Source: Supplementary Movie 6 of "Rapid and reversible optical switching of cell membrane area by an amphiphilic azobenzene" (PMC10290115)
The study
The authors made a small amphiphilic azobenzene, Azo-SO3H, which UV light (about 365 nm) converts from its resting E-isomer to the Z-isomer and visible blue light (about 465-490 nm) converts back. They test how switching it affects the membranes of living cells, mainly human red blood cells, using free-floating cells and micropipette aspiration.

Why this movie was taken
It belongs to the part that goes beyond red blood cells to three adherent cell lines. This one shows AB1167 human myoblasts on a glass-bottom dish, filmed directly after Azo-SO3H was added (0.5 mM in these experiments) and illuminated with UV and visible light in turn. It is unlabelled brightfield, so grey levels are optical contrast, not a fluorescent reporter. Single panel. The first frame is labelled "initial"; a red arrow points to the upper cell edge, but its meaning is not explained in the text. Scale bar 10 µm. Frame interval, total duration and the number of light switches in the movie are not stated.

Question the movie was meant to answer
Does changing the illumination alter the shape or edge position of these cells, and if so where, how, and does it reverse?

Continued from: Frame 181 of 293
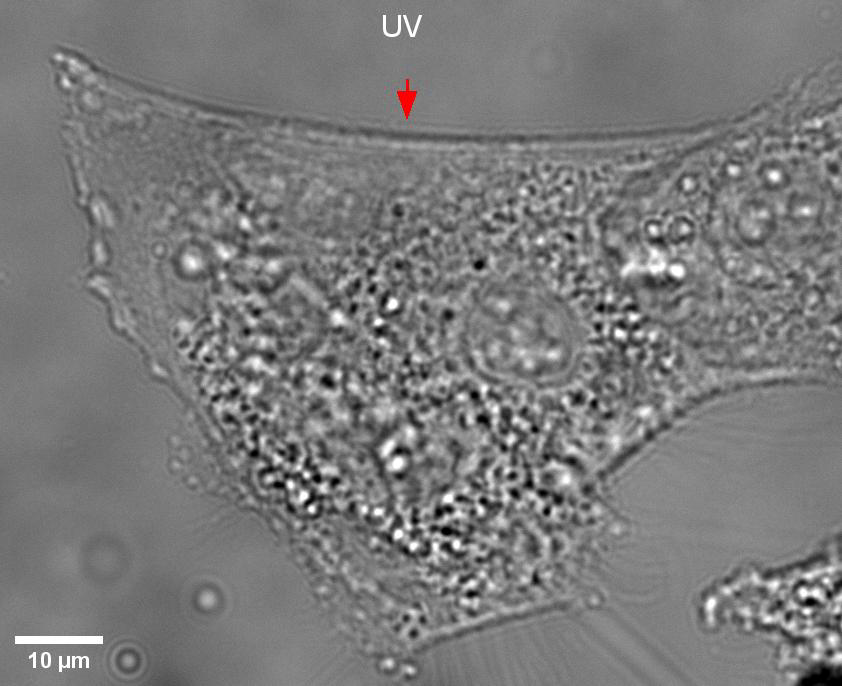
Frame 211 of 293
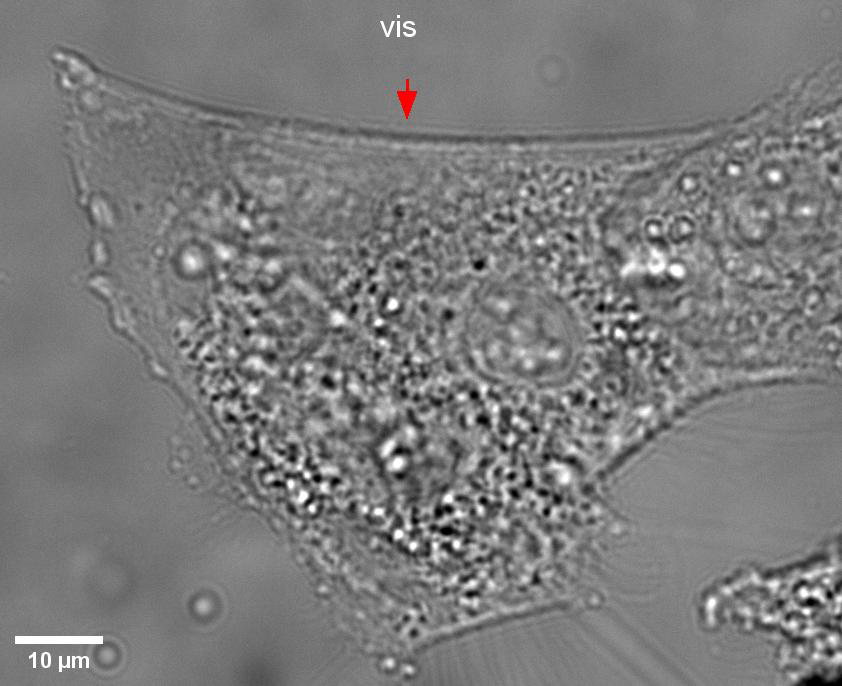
The myoblast pulls its arrowed edge in for the fourth time. The edge starts inward at frame 187 and has moved about 0.15 µm by frame 190, then slackens by some 0.03 µm and stays drawn in to frame 211. The beaded corner and lower margins follow by a few hundredths of a micrometre, and their fibres and attached bodies hold. The label changes to visible at frame 201, but the edge stays in until the end of this interval, where the picture is only starting to brighten.

The second, third and fourth steps are nearly equal, so Azo-SO3H is neither building up its effect nor losing it quickly. The Z form probably holds the raised tension while UV-made isomer remains, and adhesions and cortex restrict it to a small elastic movement. The intact outline still argues against gross membrane damage.

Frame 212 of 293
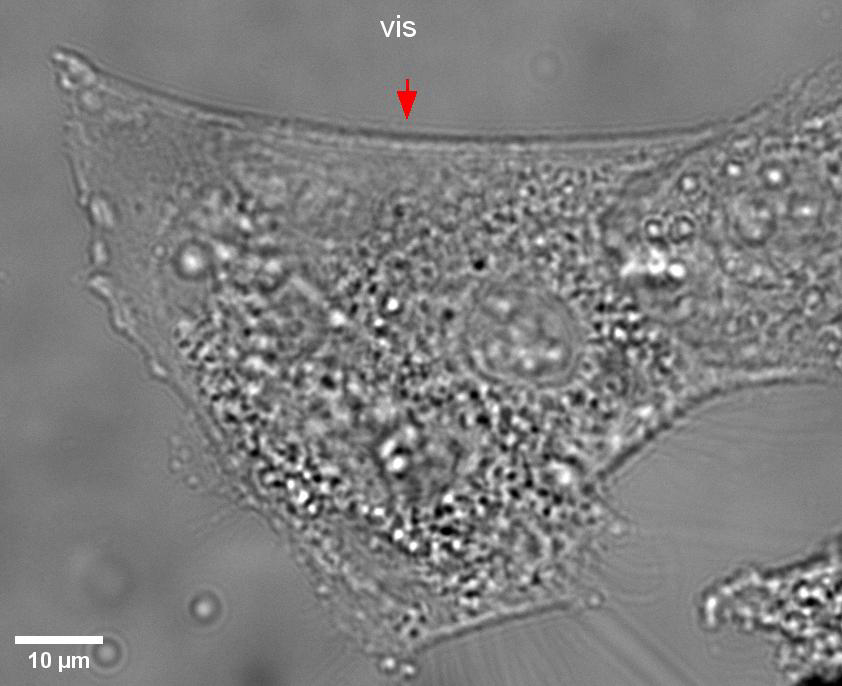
The myoblast begins its fourth release: the arrowed edge moves outward by about 0.04 µm in this single frame, while the picture brightens as blue light probably reaches the cell. Conversion of Z-Azo-SO3H back to E should be lowering the tension that held the edge inward. The movement is large compared with the edge's resting variation of under 0.01 µm, so it is the start of a real return.

The nucleus keeps its oval outline and nucleolar spacing, and the granules beside it hold their pattern. The response is therefore mechanical and mainly at the long free edge, without sudden swelling such as a leaky membrane might bring.

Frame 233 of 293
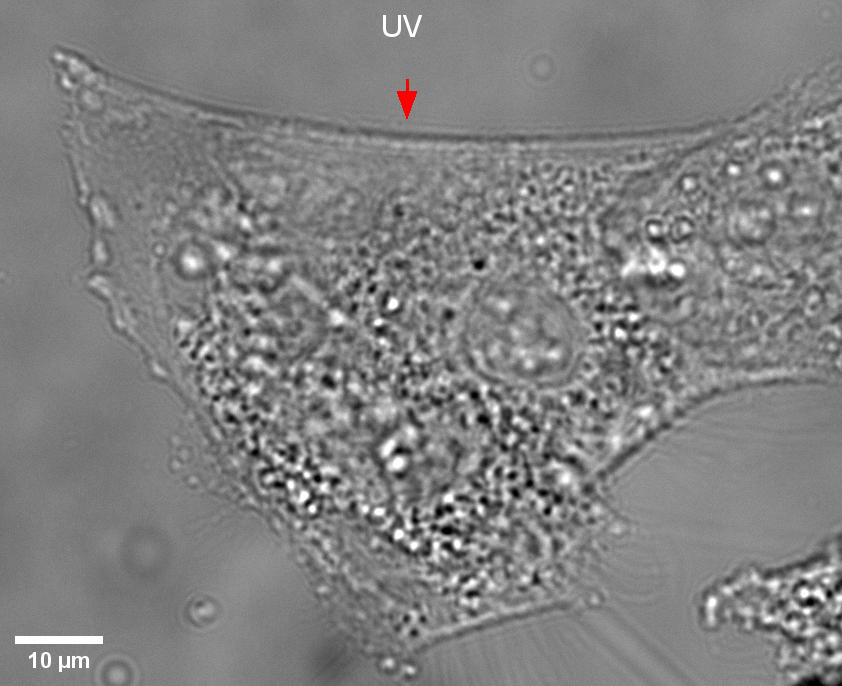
The myoblast completes its fourth recovery. The arrowed edge moves outward by a further 0.1 µm by frame 218 and then holds to frame 233, with the concave margin and lower fibres steady. The edge has again returned to its relaxed line once blue light was on, so the reversal is as repeatable as the pull.

The UV label returns at frame 228, but the picture is still bright and the edge has not moved, so the fifth UV exposure has probably not reached the cell. The refractile pair below the nucleus and the surrounding granules keep their spacing, with no swelling. Particles in the medium drift by micrometres over the same stretch, while the cell's edge moves by a tenth of that or less, which shows how firmly adhesions and cortex limit the response.

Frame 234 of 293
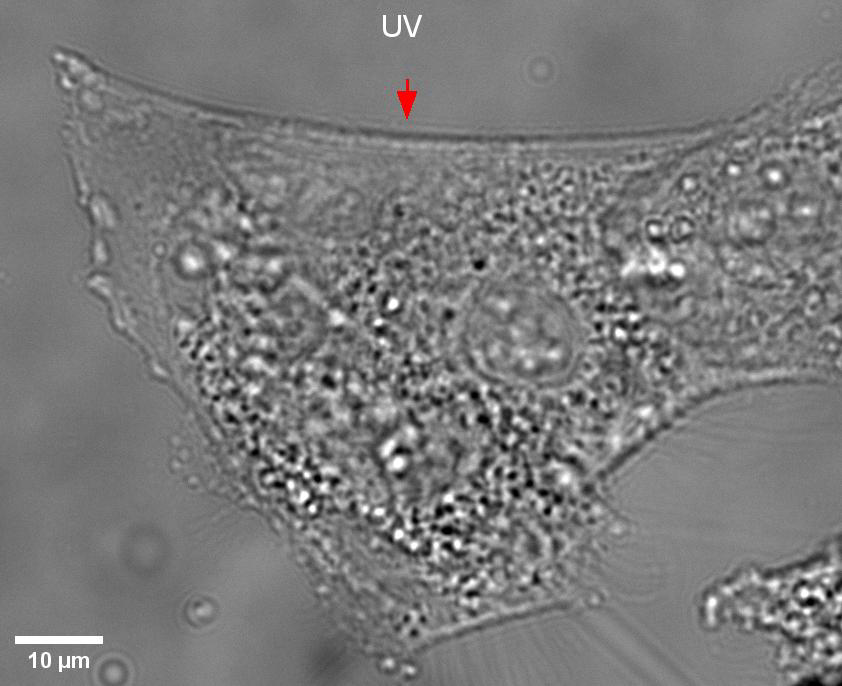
The myoblast stays relaxed as blue light apparently goes off: picture brightness drops sharply in this frame, but the arrowed edge stays in place to within 0.01 µm. The concave margin below the nucleus, the nucleus itself and the ring-like vesicles also hold. Azo-SO3H should remain mostly in the E form without blue light, so membrane tension should not change yet.

The same combination of darkening and a still edge came before the earlier inward steps, so this frame is probably the gap between blue and UV. Particles in the medium move only about half a micrometre or less, so little time has passed.

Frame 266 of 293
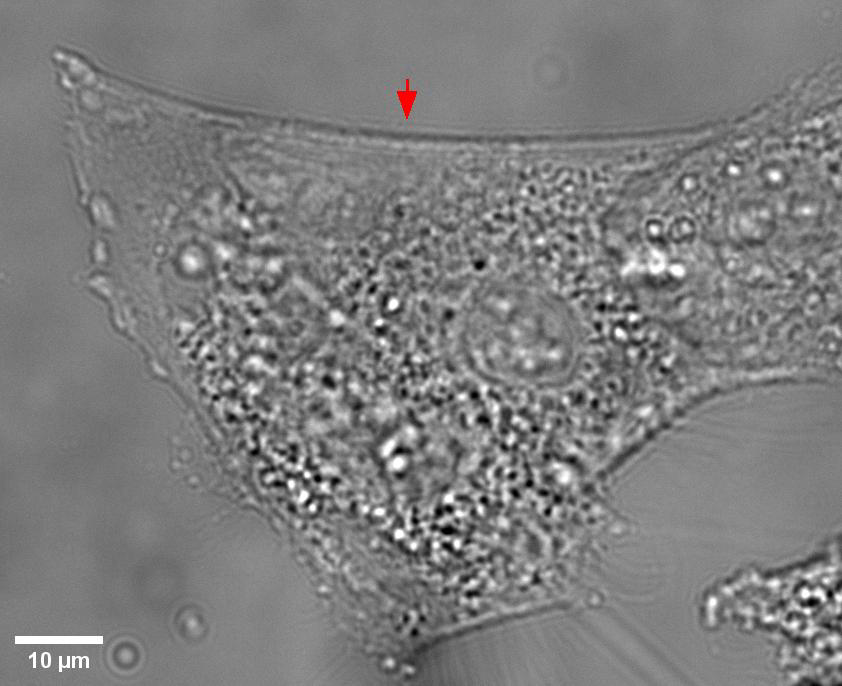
The myoblast pulls its arrowed edge in for the fifth time and then starts to let it go. The edge moves inward by about 0.16 µm between frames 240 and 245, slackens by a few hundredths of a micrometre, and begins to move outward at frame 265 as the picture brightens. The light label disappears at frame 255, so the return to blue light has to be inferred from this brightening, which accompanied each earlier release.

Five UV periods have now each drawn the edge inward, the first most strongly and the rest by nearly equal amounts. Azo-SO3H switching is thus the likely trigger, with cortex, adhesions and membrane reserves keeping the response elastic and small. The nucleus and granules show no swelling or collapse.

The lower corner darkens because a strongly defocused object drifts across it by roughly 10 µm, so this is not the cell thickening or contracting there.

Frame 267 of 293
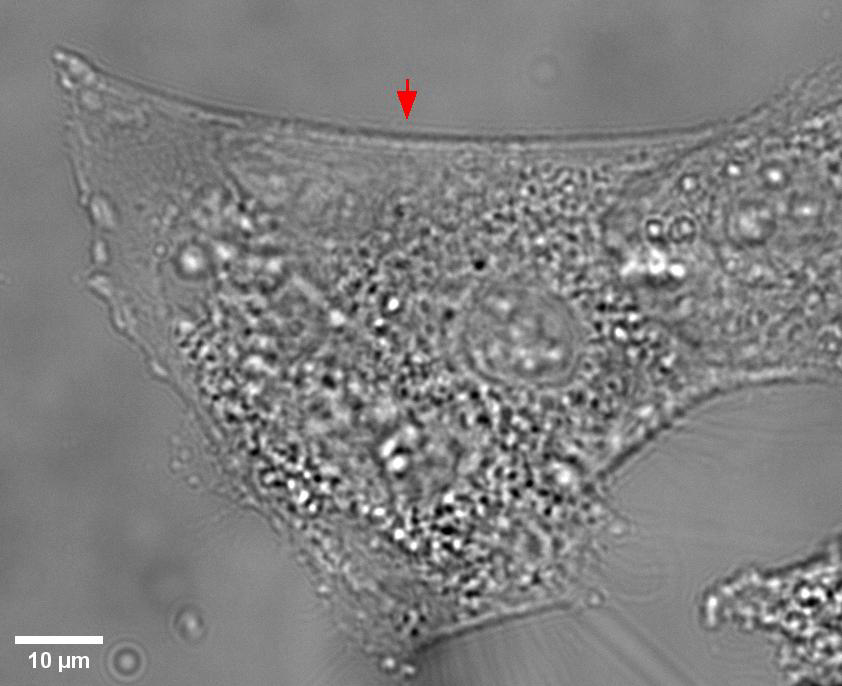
The myoblast continues releasing its arrowed edge, which moves outward by about 0.04 µm in this single frame while the picture brightens further. No label is shown, but the brightening matches earlier blue-light periods, so Z-Azo-SO3H is probably being returned to E and the tension along the edge is falling.

The refractile pair and most granules keep their arrangement and the nucleus its outline, so the movement is concentrated at the free edge. In the medium, a faint particle beyond the arrowed edge moves about 1 µm and another changes its central contrast almost in place. The cell's sharpness holds, so its edge movement is not a focus effect.

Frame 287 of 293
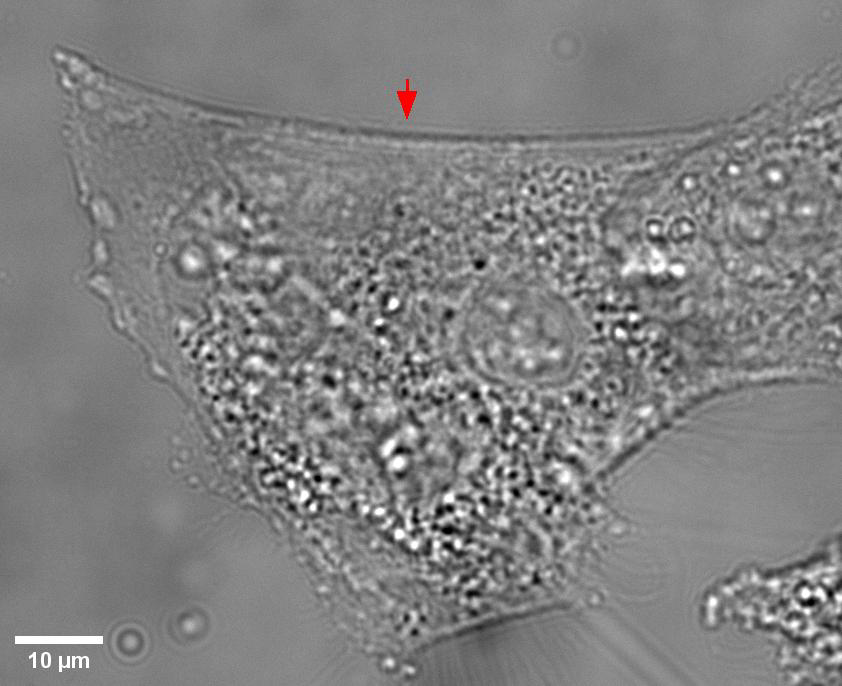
The myoblast completes its fifth recovery and comes to rest. The arrowed edge moves outward by about 0.06 µm by frame 273 and then holds nearly still to frame 287, with the opposite concave margin and fine fibres in place. Each of the five inward pulls has therefore been released. The edge now lies a little outside its starting line, but most of that offset is a slow drift shared with the rest of the field.

No light label is shown. The picture keeps its blue-lit brightness, so there is no sign of a sixth UV exposure reaching the cell in these frames, and the still edge cannot be read as a failure to respond. The nucleus and refractile pair hold, with no swelling. One particle in the medium drifts almost 4 µm and another about 2 µm, far more than any part of the cell moves.

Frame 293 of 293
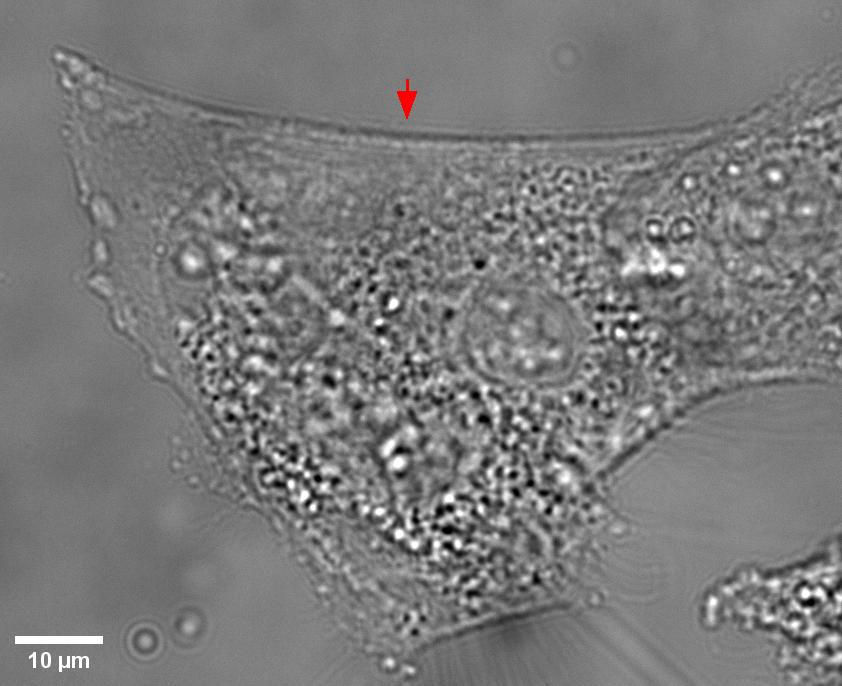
The myoblast ends the movie relaxed, with its arrowed edge still to within 0.01 µm over these last frames. Picture brightness falls at frames 288 and 289, probably as blue light goes off. Earlier cycles had a gap of about six or seven frames between this darkening and the inward step, so the movie probably stops just before the next response could appear. The concave margin, nucleus and refractile pair hold, while one particle in the medium drifts almost 2 µm.

Over the whole movie the arrowed edge moved inward in each of five UV periods, by about 0.24 µm the first time and roughly 0.15 µm after that, and moved back each time blue light appeared. The simplest account is that E-to-Z switching raises tension or reduces membrane area and Z-to-E switching undoes it, while adhesions and cortex keep the movement small and elastic. No retraction, blebbing or swelling built up. Cells exposed to the same light without Azo-SO3H would be needed to exclude a direct effect of UV.

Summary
The spread myoblast holds its free edges where inward pull from actomyosin and membrane tension is balanced by anchorage. Azo-SO3H should insert into its plasma membrane and change membrane area or tension when switched. No clock is shown, so times are frame numbers. The UV label appears at frames 15, 69, 123, 174 and 228 and the visible label at 42, 96, 150 and 201; no label is shown from 255. Picture brightness, probably leaked blue light, rises only at about 50–55, 106–109, 159–163, 211–214 and 265–268, so the light seems to reach the cell about 8–13 frames after its label. The arrowed edge steps inward at frames 28, 82, 136, 187 and 241, and returns each time the brightness rises. The first step is about 0.24 µm and the later ones roughly 0.15 µm. Fibres and adhesions hold, without blebbing, rounding or large retraction. Adhesions, cortex and membrane reserves probably keep the response small and elastic.

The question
Yes, the edge position changes with illumination and reverses. UV draws the upper edge inward, deepening its bow, most at mid-span near the arrow and less toward the ends; the opposite concave margin, the lower margin and the beaded corner move inward by less than about 0.1 µm. Each step takes two to five frames, slackens partly, and is undone over several frames under blue light, through five cycles. The end of blue light (frames 75, 129, 181, 234) leaves the edge still, so brightness alone does not shift it. The pull in a concave edge suggests a rise in tension or a loss of membrane area under UV, but tension was not measured. In vesicles containing a different photoswitch, azo-PC, UV instead expands the membrane, and blue light reverses it (PMC10625111), so the direction need not be general. Light-only and compound-only controls would be needed to rule out a direct effect of UV or heat.

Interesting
The first inward step is larger than the later four, and in it much of the cell shifts toward its middle. Stored membrane slack or Azo-SO3H lost from the membrane after the first switch could explain this. I am confident of the size difference, not its cause; dose series and membrane-tension probes would test it.

The edge stays drawn in until blue light appears, even many frames after the sharp UV step. The Z form may hold the cell in the tightened state. My confidence is moderate, because the moment UV ends is not clearly visible; a long dark period after UV would test it.

Granules beneath the arrowed edge look more distinct and rounded in frames 161–293 than in frame 1, and the paired vesicles between the nuclei become clearer rings. Mitochondria or vesicles may be changing under UV or compound, but a small focus change could do this. My confidence is low; organelle dyes with z-stacks would help. The granular body beyond the lower margin also withdraws its near tip, but only by about 0.9 µm, part of it drift shared with the field.

